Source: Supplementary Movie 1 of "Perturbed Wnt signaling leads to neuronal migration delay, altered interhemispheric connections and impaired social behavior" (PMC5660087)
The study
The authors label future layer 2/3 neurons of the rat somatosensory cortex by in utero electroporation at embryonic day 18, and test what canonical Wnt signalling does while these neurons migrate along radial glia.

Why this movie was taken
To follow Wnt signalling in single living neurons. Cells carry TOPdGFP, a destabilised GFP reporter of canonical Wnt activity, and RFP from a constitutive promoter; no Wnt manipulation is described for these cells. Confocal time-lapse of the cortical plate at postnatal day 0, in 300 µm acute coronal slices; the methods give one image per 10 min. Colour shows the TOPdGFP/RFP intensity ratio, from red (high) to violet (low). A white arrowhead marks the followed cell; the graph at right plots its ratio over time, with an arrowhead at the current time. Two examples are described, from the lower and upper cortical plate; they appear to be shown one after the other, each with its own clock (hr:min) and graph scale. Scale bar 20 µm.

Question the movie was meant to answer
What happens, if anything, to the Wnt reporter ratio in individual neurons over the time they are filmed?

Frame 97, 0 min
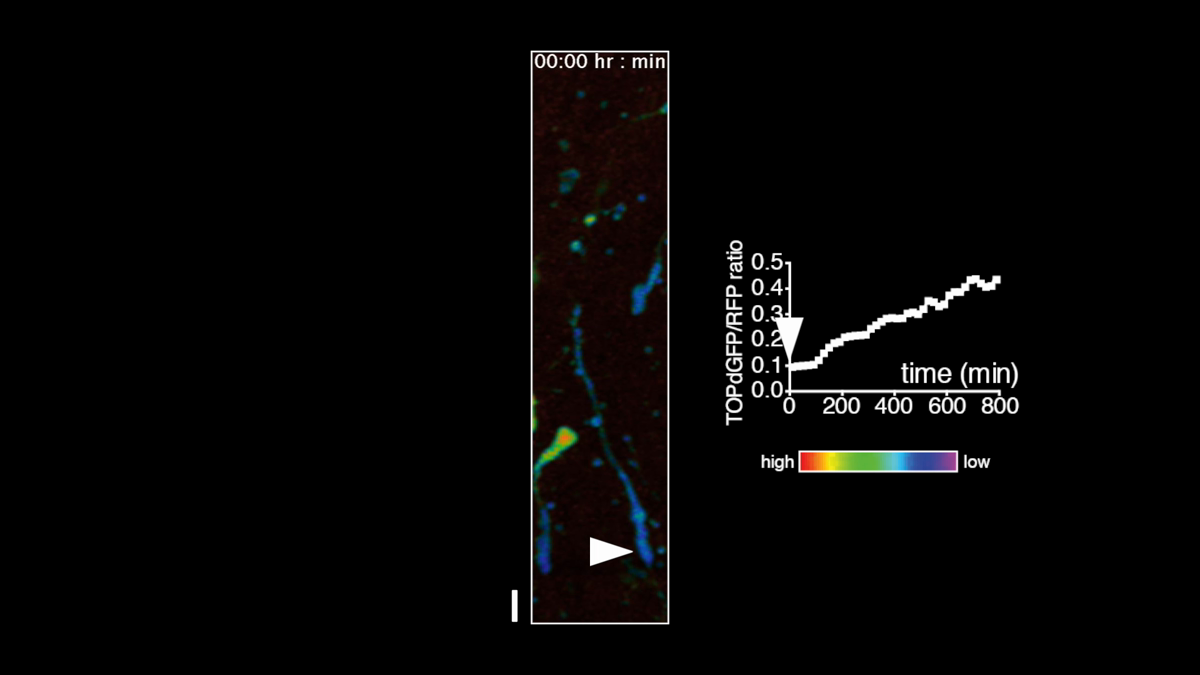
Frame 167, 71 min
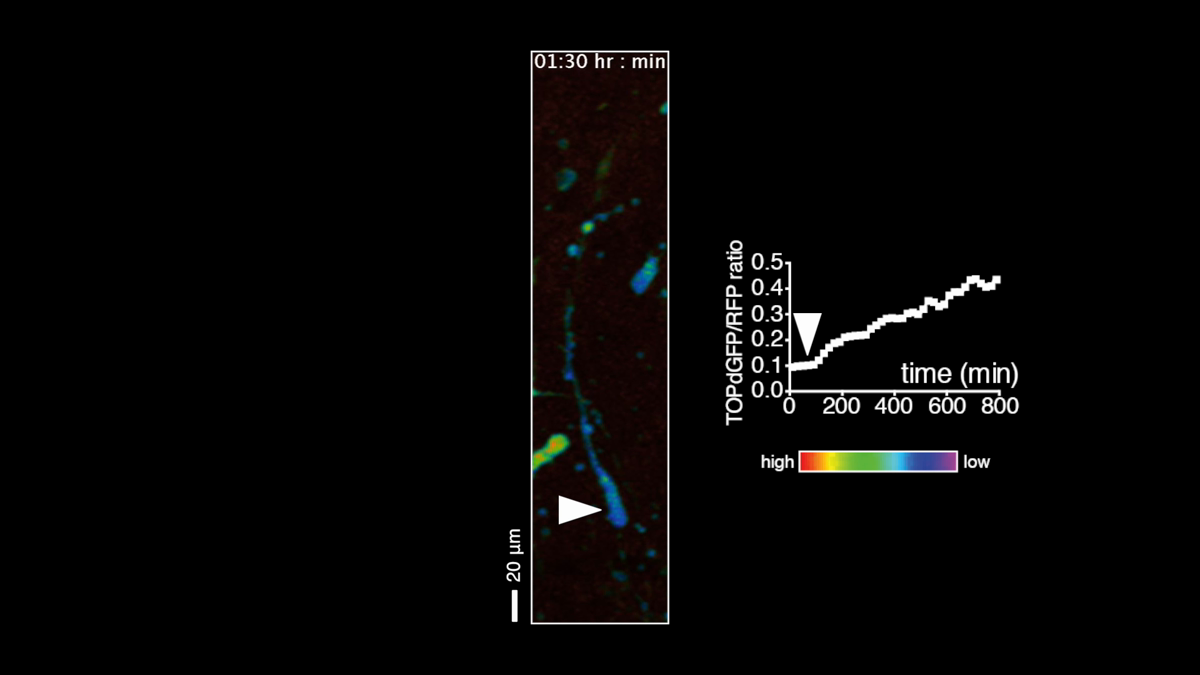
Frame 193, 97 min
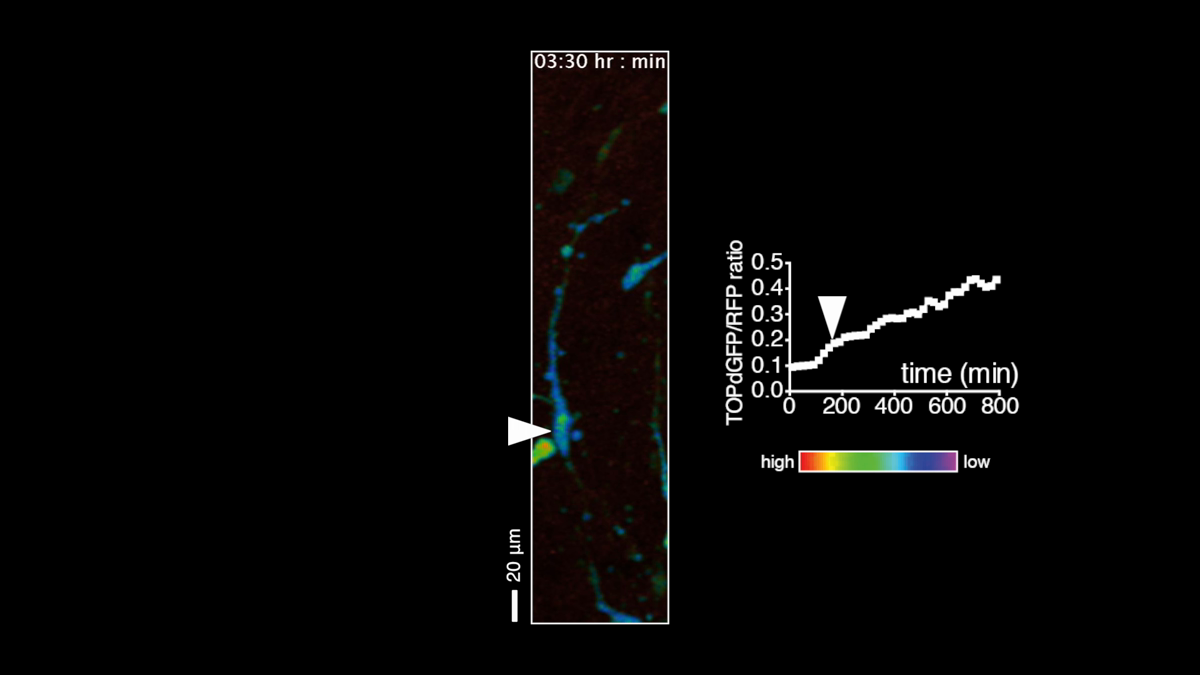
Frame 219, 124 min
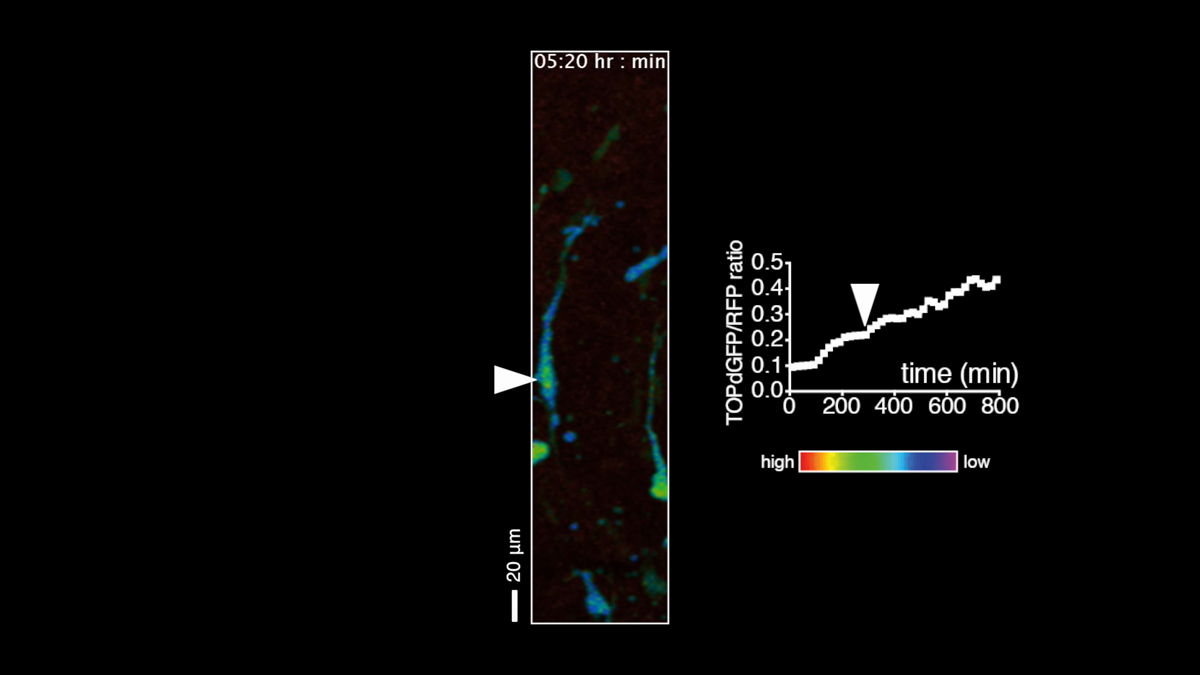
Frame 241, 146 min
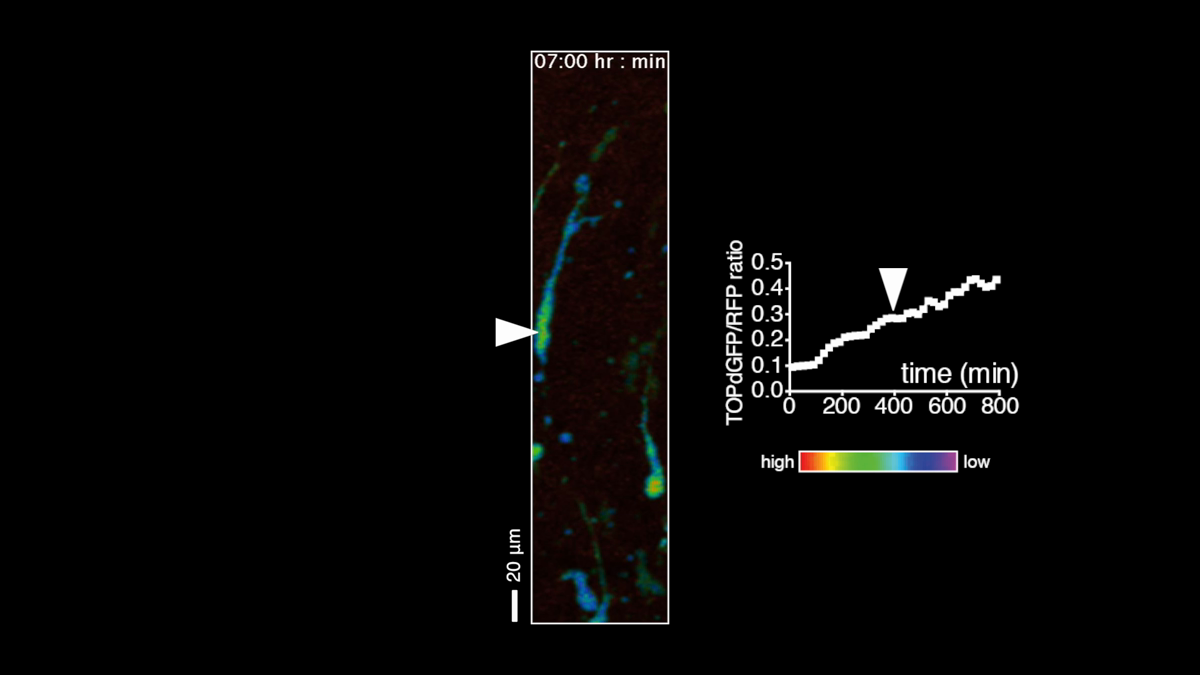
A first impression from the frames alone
Both Wnt reporter traces climb in pulses, with a similar apparent spacing of roughly 2.5-3 h. Seen: the lower cell's rise is a staircase. Read from the small graph, plateaus or local peaks begin near 200, 370, 530 and 700 min. The upper cell has a peak near 140 min, a shelf near 310-330 min and a peak near 460 min. Both sets are spaced by very roughly 150-170 min. Established: canonical Wnt signalling induces its own inhibitors such as Axin2, and Wnt targets oscillate in some tissues. Inference: TCF/LEF output may come in bursts during radial migration, with a ramp made of successive pulses. Caution: there are few cycles, the readings are coarse, the trace may be smoothed, and changes in focus or soma shape could add steps.

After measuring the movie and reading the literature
Wnt reporter steps are plotted, no shared rhythm
The plotted Wnt reporter ratio of two migrating rat neurons rises unevenly, with pauses and dips, but the two cells show no shared 2.5-3 h rhythm beyond what random wandering gives.

As layer 2/3 neurons climb the cortical plate, a destabilised Wnt reporter brightens relative to a constitutive red protein. The first reader saw pulses about 2.5-3 h apart in both plotted cells and suggested a feedback rhythm. The tests that would settle a cause (raw channels, a live constitutive dGFP control, many cells) cannot be run on this movie.

The unevenness is there in 2 of 2 plotted cells. I digitised both graphs; points are 20 min apart. The lower cell rises from 0.095 to 0.437 with shelves near 210-290 and 370-410 min and dips after 530 and 710 min. The upper cell peaks at 149 min, falls to 0.235 at 227 min and peaks again at 463 min. Its supposed middle pulse is one flat interval within a rise. The same curves are printed in Fig. 1a, and the text calls the signal dynamic.

The shared rhythm does not survive. A weak 170 min component appears in 1 of 2 cells (R2 0.33-0.40; p about 0.1 once the period is searched). The other shows little there (R2 0.05-0.20) and fits under two cycles of 310 min or longer. The shared-period test gives p = 0.74-0.82, and random traces with the same step statistics have median spacings of 153 and 196 min. A planted 160 min wave of amplitude 0.02 was found in the lower cell about three times in four; smaller waves would usually be missed, and power in the upper cell was not tested.

After seeing the traces I compared them with soma movement. Both cells advance in jumps, and ratio rise correlates with advance (r = 0.31 lower, 0.55 upper; joint p = 0.0016, or 0.0052 with lag choice). Against this: only two cells, opposite preferred lags, circular-shift ranks of 0.05 and 0.036, no relation between ratio level and speed, crossed-cell values reaching 0.43, and a lower-cell rise at 500-530 min while nearly still. It is a lead, not a result.

Measurement remains a live cause. Ratios were measured by hand at the soma. Coloured pixels follow the lower ramp (r = 0.93-0.94) and only partly its steps; they do not follow the upper trace. The upper soma meets a high-ratio neighbour during its largest rise. Lower-movie neighbours and background do not share the residual. The paper's reporter controls are not live traces, and Movie 2 has no reporter.

Uneven single-cell Wnt dynamics, including two waves of beta-catenin, are known, as is saltatory migration. The uneven rise is already published; the common pulse interval is not supported.

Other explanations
1. Wnt feedback oscillator (Axin2), 2.5-3 h. For: weak 170 min component in 1 of 2 cells. Against: p about 0.1 once searched; not in the other cell; no perturbation. About 5%.
2. Measurement: hand-drawn soma region, shape, focus, dim-channel background. For: manual soma measurement; rises go with soma jumps; upper hue disagrees with plot; lower residual correlates with segmented area, 0.46. Against: ratio should cancel shared focus change; lower hue partly shows the steps; residual against displayed brightness is weak (-0.23, -0.08) and upper area 0.07. Display brightness is not raw intensity. About 40% for a major share.
3. Transcription linked to locomotion. For: joint p = 0.0016; the paper reports slower migration with dnTCF4. Against: post hoc, 2 cells, inconsistent lag, and a slow reporter (d2GFP about 2 h, PMC9395189; this construct's half-life not found). About 12%.
4. Autocorrelated noise, biological or technical, unrelated to movement. About 43%.
5. High-ratio neighbour in the upper movie: the soma converges on it during the large rise at about 345-460 min. Later persistence does not discriminate, since the neighbour stays adjacent. Could affect one rise in one cell; counted within rival 2.
6. Field-wide drift, lower movie: two neighbours and background do not follow the residual (-0.25, -0.35, -0.12, 0.12), though each neighbour covers only 22-26 time points. Not tested in the upper movie.

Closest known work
Nearest opened: PMC5161448. Single human cells show variable nuclear beta-catenin after Wnt3a, some in two waves (e.g. 30-150 and 330-435 min). Same: uneven single-cell Wnt dynamics. Differs: added ligand, beta-catenin not a TCF reporter, not neurons, no fixed period. PMC5660087 (source, opened in passages): same traces, called dynamic. What is left as new: nothing established; only the post hoc ratio-rise versus soma-advance lead. PMC9395189 (opened): destabilised TCF reporters in quail, d2GFP half-life 2 h. PMC2440755 (opened): saltatory cortical neuron steps, imaged at 2 min intervals, no Wnt reporter. PMC3192063 and PMC2686089 (abstracts only): Wnt feedback in the segmentation clock. Boitard 2015, the authors' earlier paper, was not found in the searches or read.

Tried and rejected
Shared period by least-squares spectrum and surrogates: not found. Field-wide drift in the lower movie: not supported. Recovering traces from pseudocolour: works for the lower ramp, fails for the upper cell. Ratio level against speed: no relation (-0.14, -0.005). Brightness as focus proxy: weak and not raw intensity. First arrowhead tracking lost the arrow at the panel border; redone with complete tracking.

